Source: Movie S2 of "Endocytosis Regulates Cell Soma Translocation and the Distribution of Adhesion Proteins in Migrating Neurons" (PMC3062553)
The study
The authors examine young neurons migrating out of explants of the rodent anterior subventricular zone (SVZa; species not stated for this movie), embedded in a three-dimensional Matrigel/collagen gel. They interfere with clathrin or dynamin and follow migration. These neurons have a leading process in front and a cell soma behind; a transient swelling, the cytoplasmic dilation, can form in the leading process just ahead of the soma.

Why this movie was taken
It tests acute, reversible drug treatment on a single neuron. MiTMAB is a small-molecule dynamin inhibitor; its concentration here is not given. The protocol was normal imaging medium, then medium with MiTMAB for 30 min, then washout into normal medium. Imaging is transmitted-light DIC (grey), with no fluorescent marker. One image per minute, 138 frames; no clock or scale bar is visible in the frames checked. The cell is in a narrow strip at the left; the rest is black in the first and last frames, and its purpose is not stated. The frames at which medium was changed are not given.

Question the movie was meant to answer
How do the soma, the cell rear and the leading process behave over time before, during and after exposure to MiTMAB?

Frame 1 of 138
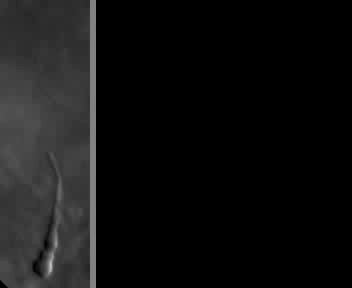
This young neuron from the anterior subventricular zone migrates through the gel by a two-part cycle: its leading process explores and grips the matrix, then the soma follows in jumps. In other studies of such neurons, the centrosome and Golgi enter a dilation ahead of the nucleus, microtubule and dynein forces pull the nucleus forward, and actomyosin contraction pushes from behind. The rear must also release its adhesions. Clathrin-mediated endocytosis could help by internalising integrins and recovering rear membrane, and dynamin is the GTPase that pinches such vesicles free. MiTMAB blocks dynamin's recruitment to membrane, so treatment and washout test whether the soma needs this activity from minute to minute, and whether the leading process needs it equally.

The neuron is now clearly polarised, presumably still in normal medium: a compact soma with a blunt rear and no evident trailing process, and a single long, gently bent leading process several soma lengths long. Just ahead of the soma the process widens into a swelling behind a narrower neck, consistent with a cytoplasmic dilation and so probably with a cell preparing to move its nucleus. One frame cannot show whether it is advancing, and DIC cannot reveal the organelles or endocytosis itself.

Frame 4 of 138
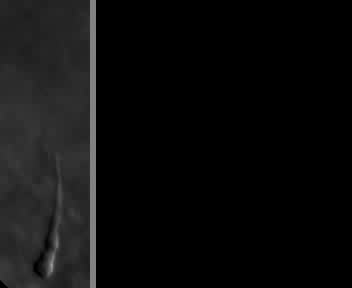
The soma is in a pause between jumps: over these three minutes the cell rear holds its place, and the swelling ahead of the soma neither advances nor empties. The front of the soma tapers a little more smoothly into the neck than before. That could mean the nucleus or cytoplasm is beginning to be drawn toward the dilation, but a small change in shape without displacement does not show that nuclear movement has started. A standstill this short is normal for saltatory migration, so it cannot be read as a drug effect.

The tip of the leading process is probably more active. Its end changes from a clear bend to a straighter, fainter course, with a weak second edge extending beyond and beside it. This would fit a growth cone widening or testing a new direction through actin-driven protrusion while the soma waits, although contrast there is too low to exclude the tip simply shifting out of focus.

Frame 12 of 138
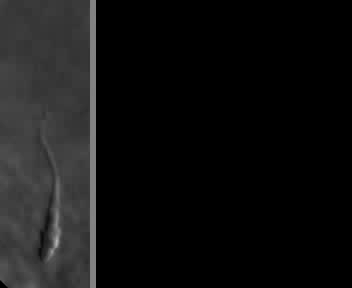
The neuron ends its pause and is now partway through its first clear jump. For about five minutes the rear barely creeps while the leading process lengthens along the weak second edge seen earlier. That edge becomes the process's firm, bent course, so the tip was indeed exploring a new direction rather than only drifting out of focus. Meanwhile the separate swelling flattens into a thicker, smoother proximal process, and the neck opens.

Then, within about three minutes, the bulk of the soma moves forward by about one soma width into the place of the former dilation. The widest part of the cell now lies there, and the once blunt rear has become a narrow, shortened tail. The nucleus has probably been carried forward, pulled along microtubules, pushed by actomyosin contraction, or both; DIC cannot separate these. The rear has moved less than half as far as the bulk, so adhesions there are probably still releasing and the jump is not yet complete. This is presumably the untreated baseline.

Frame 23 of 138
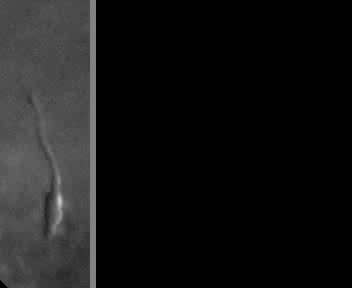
The neuron completes its jump and then pauses. Over the first five minutes or so the front of the soma, its bulk and its rear all move forward together, the rear by about one soma width and the front by slightly more, at a fairly even pace and without a halt. They then stop at about the same time. Adhesions under the rear have therefore let go steadily as the soma advanced, probably through actomyosin contraction together with adhesion disassembly. Integrin endocytosis could contribute, but DIC cannot show it.

For the next six minutes or so the rear stays put and narrows into a short, tapered end, while the front of the soma hardly moves. The leading process keeps growing: its faint, broadened tip reaches further forward and to one side, fitting a growth cone exploring while the soma waits. No separate dilation has clearly re-formed ahead of the soma, so the next nuclear move is probably not yet prepared. A pause this short fits the normal cycle, and without a known medium-change time it cannot be credited to MiTMAB.

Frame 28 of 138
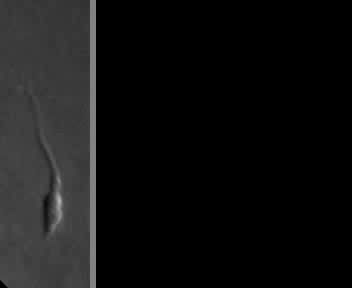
The soma stays paused, now about eleven minutes into this standstill, while the neuron appears to begin preparing its next jump. The rear remains a short tapered end in the same place, so its adhesions probably still hold, or too little contractile force is acting on them. Just ahead of the soma, a slight swelling becomes visible from about the second minute and persists, with a narrowing between it and the soma. This fits an early, small cytoplasmic dilation, into which the centrosome and Golgi may be moving, but the nucleus has not followed.

The leading process keeps its course and its faint tip reaches slightly further forward, so the front probably still explores without the soma.

The soma looks rounder and crisper only in the last minute, when the whole background also changes abruptly. Refocusing or a medium change could explain this, so it is neither a reliable shape change nor proof that MiTMAB has arrived.

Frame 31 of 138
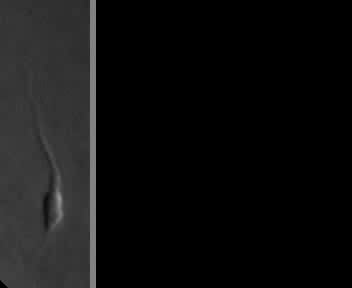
The soma stays in its pause, now about fourteen minutes long, while the rear and front of the neuron change shape around it. For two minutes the cell holds still, apart from a faint, shifting tip. In the last minute the rear of the soma looks slightly shorter and blunter, and a thin, faint thread trails behind it. This would fit a retraction fibre, with the rear drawing in while a few adhesions still hold, but the front of the soma has not advanced.

Ahead, the leading process now ends in a thin, straight extension well beyond its earlier tip, so protrusion probably continues without the soma. The slight swelling has smoothed into a tapering neck, which weakens my earlier reading of it as a forming dilation.

These changes coincide with a darker, lower-contrast image. A focus shift or medium change could have exposed the thread and distal process, so neither their sudden appearance nor the pause identifies MiTMAB's arrival.

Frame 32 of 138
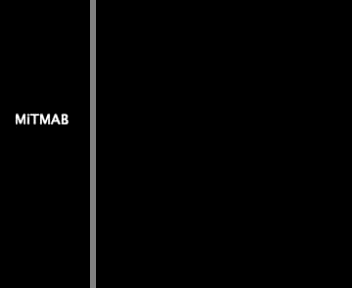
The neuron itself is hidden for this frame: a title card reading "MiTMAB" marks the switch to the dynamin inhibitor, so no cell behaviour can be read here. The card does settle the timing left open in earlier notes. The first jump and the roughly fourteen-minute pause after it probably all belong to normal medium, so that pause began as part of the untreated cycle and was not caused by the drug. It was still running at the switch, so its natural length is unknown.

This makes the test harder to read. The neuron enters treatment with its soma already paused, its rear blunt and its leading process extended, so a further standstill could simply be the same pause continuing. A stronger sign of dynamin dependence would be a soma that stays put much longer and resumes after washout. MiTMAB must first diffuse through the gel and enter the cell, so any effect may lag, and the card does not show how much real time passed during the medium change.

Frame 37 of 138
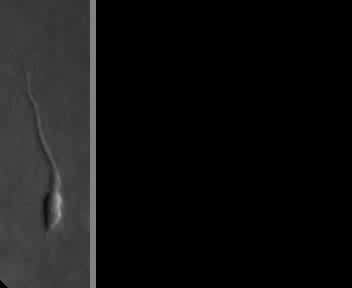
The neuron enters MiTMAB intact and still polarised, so early drug exposure has neither collapsed the leading process nor visibly damaged the cell. That matters because MiTMAB is a surfactant-like molecule that could harm membranes in general. The leading process remains long and continuous, with a bend near its faint distal end, so its cytoskeleton and adhesions still support it; one view cannot show whether the tip is growing.

The soma is a compact oval with a short, pointed rear, and a faint thread seems to trail behind it, as before the switch. Some rear adhesions may therefore still hold. Ahead, the proximal process is slightly thick but meets the soma at a clear shoulder, with no separate dilation, so no nuclear jump appears imminent.

Soma, rear and leading tip lie almost exactly where they were just before the card, so the neuron neither jumped nor drew back while it was hidden. The pre-drug pause has simply carried over. This is the starting state in drug, not evidence that blocking dynamin has stopped the soma.

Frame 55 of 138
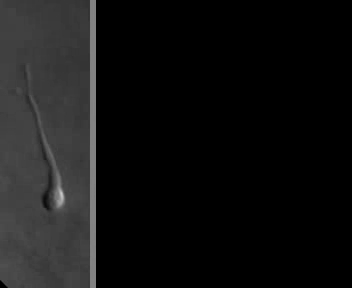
In MiTMAB, the neuron first pulls in its rear, then its soma rounds up and stalls. For about three minutes the rear holds, then over the next four or so it draws forward by most of a soma width while the front of the soma gains little, so the elongated soma shortens and this is not a full jump. As it shortens, the proximal process ahead thickens, so some cytoplasm was probably pushed forward without the nucleus following. Rear adhesions must have released, probably under actomyosin contraction. Either dynamin was not yet effectively blocked, or this release did not need it.

For the next eleven minutes the rounded soma stays almost in place, with no trailing tail. A low swelling just ahead of it is visible at first but flattens into a cone. A block of adhesion or membrane recycling could cause this standstill, but it is no longer than the untreated pause, so it is suggestive only.

The leading process stays long and keeps its distal bend. Its tip reaches slightly forward for two to three minutes and then settles back, without net growth. Beside the bend a small side branch appears near the end, so the shaft can still protrude locally.

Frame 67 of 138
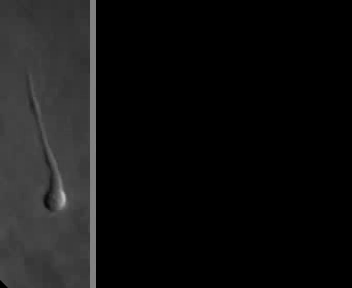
The soma stays stalled in MiTMAB, now for about 24 minutes. The rounded cell body and blunt rear have stayed in place for another twelve minutes, and since the first jump ended the soma front has gained only about a third of a soma width. The pause before the drug was at least fourteen minutes but was cut off by the switch, so the lengths cannot be compared directly. The proximal process remains a thick cone, but no separate dilation forms and no bulk moves into it. This fits a soma advance that needs dynamin, perhaps to recycle adhesions or membrane, although a naturally long pause or an off-target effect remains possible, and washout is the stronger test.

The leading process is still remodelling. A short side branch at its distal bend is clearest early on, then shrinks to a stub and disappears within about six to eight minutes. As it goes, the bend straightens and, in the last few minutes, the tip draws back by about a third of a soma width. Probably the branch lost its grip on the gel, letting tension pull the shaft straight. The process therefore stays dynamic without net forward growth, so its front is not plainly unaffected by the drug.

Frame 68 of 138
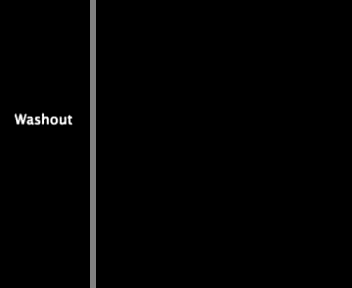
The neuron is hidden for this frame: a card reading "Washout" marks the return to normal medium, so no behaviour can be read here. The card does place the whole long standstill of the soma, about 24 minutes, inside the MiTMAB period, after an early rear retraction. The neuron goes into washout with a rounded soma, a blunt rear, a cone-shaped proximal process without a separate dilation, and a straightened but intact leading process.

As MiTMAB diffuses out of the gel and leaves the membranes, dynamin should be able to bind there again and pinch off vesicles. If the stall came from blocked endocytosis, the soma should resume jumping, perhaps after a lag and after a dilation re-forms. Continued arrest would suggest lasting damage, incomplete washout or an unrelated stop. Even recovery in one cell could be a natural pause ending, or a response to the medium change itself.

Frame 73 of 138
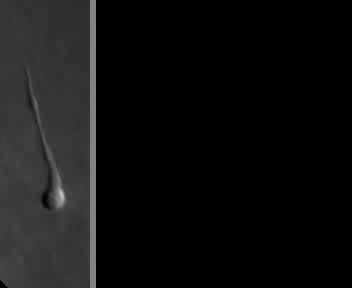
The neuron comes out of MiTMAB intact and polarised but still in its stalled form, so recovery is not yet evident. The soma is round with a blunt, tail-free rear, and the proximal process rises from it as a smooth cone with no separate dilation ahead. The nucleus therefore probably has no forward compartment to move into yet. The soma and rear lie where they did before the card, so no jump was hidden by it. Some lag would be expected while the drug leaves the gel and dynamin returns to the membrane, but the card does not show how long the medium has been changed.

The leading process remains long, nearly straight and tapering, so its cytoskeleton and anchorage have survived the treatment. A slight thickening in its distal part could be a remnant of the earlier bend and branch, or a local build-up of cytoplasm or organelles. This is the starting state for testing reversibility: the rear and soma must now advance from here.

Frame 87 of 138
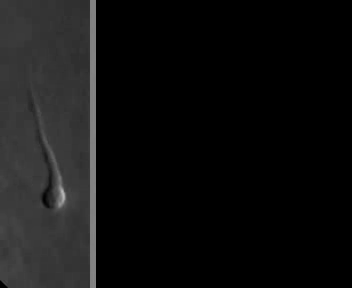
The soma remains stalled for these fourteen minutes after washout, so the neuron has not yet resumed jumping, and its leading process changes only subtly. The round cell body and blunt rear stay in place without measurable creep. Residual MiTMAB, slow restoration of membrane traffic, or the time needed to rebuild the machinery for nuclear movement could explain the lag; this pause alone does not show lasting damage.

Ahead of the soma, the smooth cone becomes a slightly thicker, more even proximal shaft with a gentle bend and a clearer shoulder. Cytoplasm, perhaps with organelles, may be starting to collect there before a dilation forms, but the change is small and no separate swelling is present. The distal thickening looks flatter after about nine minutes but shows again two minutes later as the distal shaft blurs, so it has not clearly dispersed. The tip grows fainter and at times seems broadened, possibly a growth cone exploring again, although loss of focus could also explain it; its reach shows no clear gain.

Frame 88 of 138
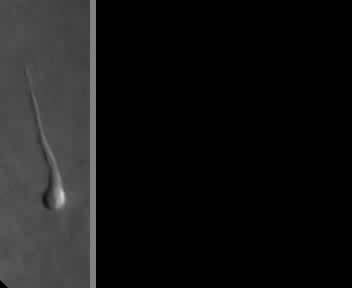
The soma does not move during this minute: its blunt rear and widest part stay in place, so the neuron is still stalled about fifteen minutes into the washout footage. A single minute is too short to say anything new about whether dynamin function has returned.

The leading process now has a distinct, slender tip at about the same reach as before. The fading noted earlier was therefore probably loss of focus rather than withdrawal, and the case for a broadened, exploring growth cone is weaker. The front of the soma also passes more smoothly into the proximal process, with less of a shoulder. This could mean cytoplasm or the nucleus is starting to shift toward the process, but the whole image brightens and sharpens in the same frame, so a focus change could produce it. No separate dilation is visible, and without forward displacement this does not count as the start of a jump.

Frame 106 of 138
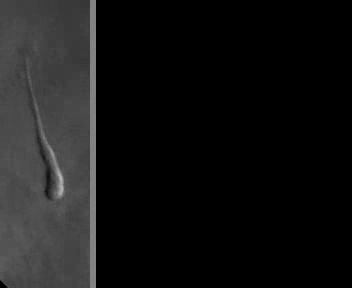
The neuron appears to be starting to move its soma again, about 33 minutes into the washout footage. For roughly the first fifteen minutes the blunt rear only creeps, while the proximal process fills out into a long, thick segment ending at a distinct shoulder, sharpest near the end of this period. This fits cytoplasm, probably with organelles, gathering into an elongated dilation and supports the earlier hint of such filling.

Over the last three minutes, the round soma narrows and lengthens into that segment and its rear moves forward by about as much as in all the preceding minutes. The nucleus is probably being drawn or squeezed ahead as rear adhesions release, consistent with recovering dynamin function. But the advance is still less than a soma length, and one cell cannot exclude a natural pause ending.

Protrusion returns before the soma moves. About five minutes in, the leading tip opens into a faint, broadened end, probably a growth cone, that reaches more than half a soma width beyond its earlier position. It draws back by about minute thirteen and extends again in the last three minutes, so exploration has resumed although lasting growth is not yet secure.

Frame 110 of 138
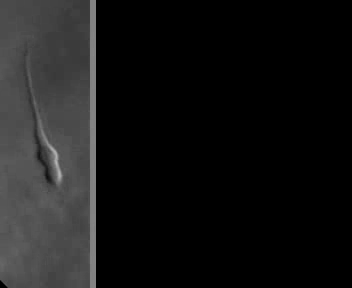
The neuron is now making its first clear jump since washout, just under 40 minutes into that footage, which confirms the start suspected in the last note. For two minutes the rear only creeps while the soma narrows and lengthens. It then speeds up, and about half of the rear's advance falls in the final minute.

In that same minute the proximal segment swells abruptly, becoming at least as wide as what remains behind it, with a slight waist between the two. The nucleus is probably squeezing into the dilation, pulled along microtubules, pushed by actomyosin contraction at the rear, or both, though cytoplasm flowing forward could also widen it. The tapering rear shows that its adhesions are letting go.

This repeats the bulk-forward, tapered-rear shape of the pre-drug jump, so the stall was reversible, as expected if recovering dynamin permits soma movement. A long natural pause remains possible. The leading process stays extended; its broadened tip appears briefly and fades, without clear net growth.

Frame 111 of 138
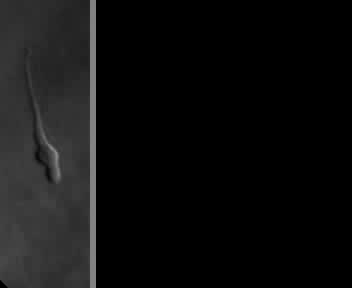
The neuron carries its jump on, with more of the cell's bulk passing from the old soma position into the swelling ahead. In this one minute the front swelling becomes clearly the widest part of the cell, while the portion behind it narrows into a stubby tail and its end draws forward only slightly. The nucleus has probably moved largely into the former dilation, although forward-flowing cytoplasm would look similar in DIC.

The bulk is again ahead of the rear, as in the pre-drug jump, so some rear adhesions probably still hold while actomyosin contraction squeezes the tail. If recovered dynamin helps by internalising those adhesions, the next few minutes should show the tail being drawn in.

The leading process keeps its course and ends in a small, faint knob that looks slightly nearer the soma. The whole image has darkened and lost contrast, so this does not establish retraction.

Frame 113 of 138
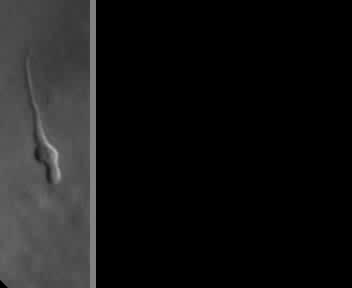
The neuron halts briefly mid-jump, with its bulk forward and its rear still held. Over these two minutes the front swelling stays the widest part of the cell and does not advance further, while the stubby tail keeps its length and its end stays in place. The tail has therefore not yet been drawn in, as the last note anticipated, so some rear adhesions probably still resist actomyosin contraction. A slightly clearer notch between swelling and tail could mean that the nucleus has settled ahead of the constriction, but the image brightens in the same minute and could exaggerate it.

In the pre-drug jump the rear lagged too at first, but then moved on with the bulk for about five minutes without such a halt. Rear release may therefore not have fully recovered, though two minutes is too short to tell this from ordinary variation. The leading process keeps its course and support. The faint knob at its tip fades from view, but changing focus and contrast leave retraction unproven.

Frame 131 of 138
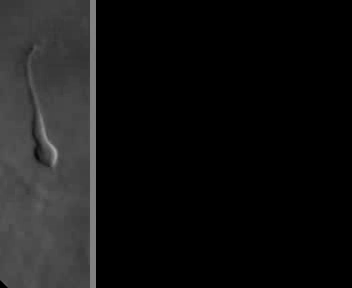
The neuron completes its first jump after washout by drawing its tail into the soma, so its rear can again release from the gel. The tail narrows and shortens slowly at first, withdraws fastest about six to nine minutes in, and is a blunt point by about twelve minutes. The soma bulk stays in place meanwhile and then rounds up, so the rear is catching up with a nucleus that probably moved earlier. Actomyosin contraction and adhesion disassembly probably drive this, perhaps helped by restored integrin endocytosis. The rear settles about fourteen minutes after the bulk stopped, whereas before the drug rear and bulk stopped almost together. That could mean incomplete recovery or ordinary variation between jumps.

As the tail empties, the proximal process thickens, and a slight notch then separates it from the soma, possibly an early new dilation. The leading tip, after holding its reach, sends a faint, irregular extension forward and to one side that becomes a bent end. This is probably a growth cone exploring a new direction while the soma pauses.

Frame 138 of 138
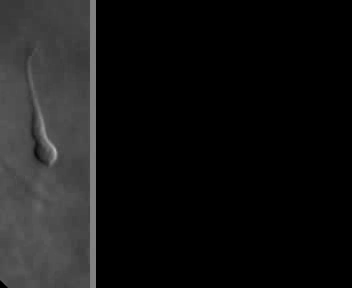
The neuron ends the movie in a new pause, seven minutes long so far, that fits the normal cycle. Soma bulk and short pointed rear stay in place, so the remaining rear adhesions probably hold. The proximal process stays thick behind the same slight notch but does not round into a separate swelling, so the early dilation suggested last time remains unconfirmed.

The leading tip's bent extension fades and seems to shorten over about six minutes, then a faint hook reappears at nearly its earlier reach. Exploration in these minutes has therefore not become further growth, and weak contrast leaves true retraction uncertain.

Overall, the soma jumped before MiTMAB, was already paused when the drug arrived, stayed stalled in it after an early rear retraction, and completed one jump with a slow rear after a long washout lag. The leading process persisted throughout, stopped gaining in the drug, and ends most of a soma width further forward. This fits a reversible need for dynamin in soma advance, but one cell cannot exclude a long natural pause or off-target effects, and endocytosis itself was never visible.

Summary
The neuron migrates by extending a leading process, moving its soma forward in jumps and then releasing its rear. Before MiTMAB (frames 1–31), the leading process grows by several soma widths. The soma bulk enters the former dilation by about frame 12, then front, bulk and rear advance together until about frame 17. A pause follows that is still running, after roughly 14 minutes, when the drug is added. During treatment (frames 37–67, about 30 minutes visible), the rear draws in over the first seven minutes with little advance of the soma front, and the proximal process thickens. The soma then rounds up and stalls for about 24 minutes. The leading process persists without net growth, gains and loses a small side branch, and straightens.

After washout (cell visible from frame 73), the soma barely creeps for about half an hour. The tip begins exploring forward from about frame 93 while the proximal process fills. The soma starts to advance around frames 103–106, and its bulk jumps at frame 110. The tail is drawn in by about frame 124, and the neuron pauses through frame 138. MiTMAB reversibly blocks dynamin recruitment to membranes (PMC4138991), so blocked adhesion or membrane recycling could explain the stall, but DIC shows neither.

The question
The movie answers this partly. Soma and rear jump before MiTMAB (frames 9–17) but have already paused when it arrives. In MiTMAB the rear first shortens (frames 39–44), then rear and soma stay still (frames 44–67). They remain nearly still early in washout (frames 73–103), then complete one jump (frames 103–124) in which the rear lags the bulk by about fourteen minutes, unlike before. The leading process persists and remodels throughout; it grows fast before the drug, gains nothing in it, and gains most of a soma width after washout.

This fits a reversible requirement for dynamin in soma movement. A second MiTMAB neuron from the same study supports it: its rear hardly advances in the drug and moves on after washout, although it too had slowed just before the drug. One pre-drug jump, a pause that began before treatment, a long recovery lag and no vehicle control leave a natural pause or off-target effect possible. An undrugged neuron expressing wild-type dynamin in the same study also crept only about a third of a soma diameter in 20 minutes before jumping.

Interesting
1. *Leading-process growth also stops here.* The tip advances far before treatment, holds in the drug, and explores again after washout before the soma moves. In other olfactory interneurons, process extension raises membrane tension and triggers rear myosin II (PMC11790904), so a stalled tip could itself delay the soma. But the study's second MiTMAB neuron keeps extending its tip while its soma stalls. Confidence: moderate for this cell, low as a general drug effect. Test: track membrane-labelled tips and somas in many cells with MiTMAB, vehicle or inducible dominant-negative dynamin.

2. *Rear shortening separates from soma advance.* Early in drug the rear draws in and the proximal process thickens while the soma front barely moves, so contraction and some release may outlast the failure of nuclear movement. Delayed drug action is equally plausible. Confidence: moderate for the shape change, low for the cause. Test: image nucleus, myosin II and adhesions during acute inhibition with a measured uptake reporter.

3. *Proximal filling precedes recovery.* The shaft thickens over some fifteen minutes before the soma jumps after washout. Rebuilding a forward compartment for the centrosome and Golgi might set the lag. Confidence: moderate for the order, low for the mechanism. Test: label centrosome, Golgi and clathrin, and compare their timing with nuclear movement across repeated washouts.

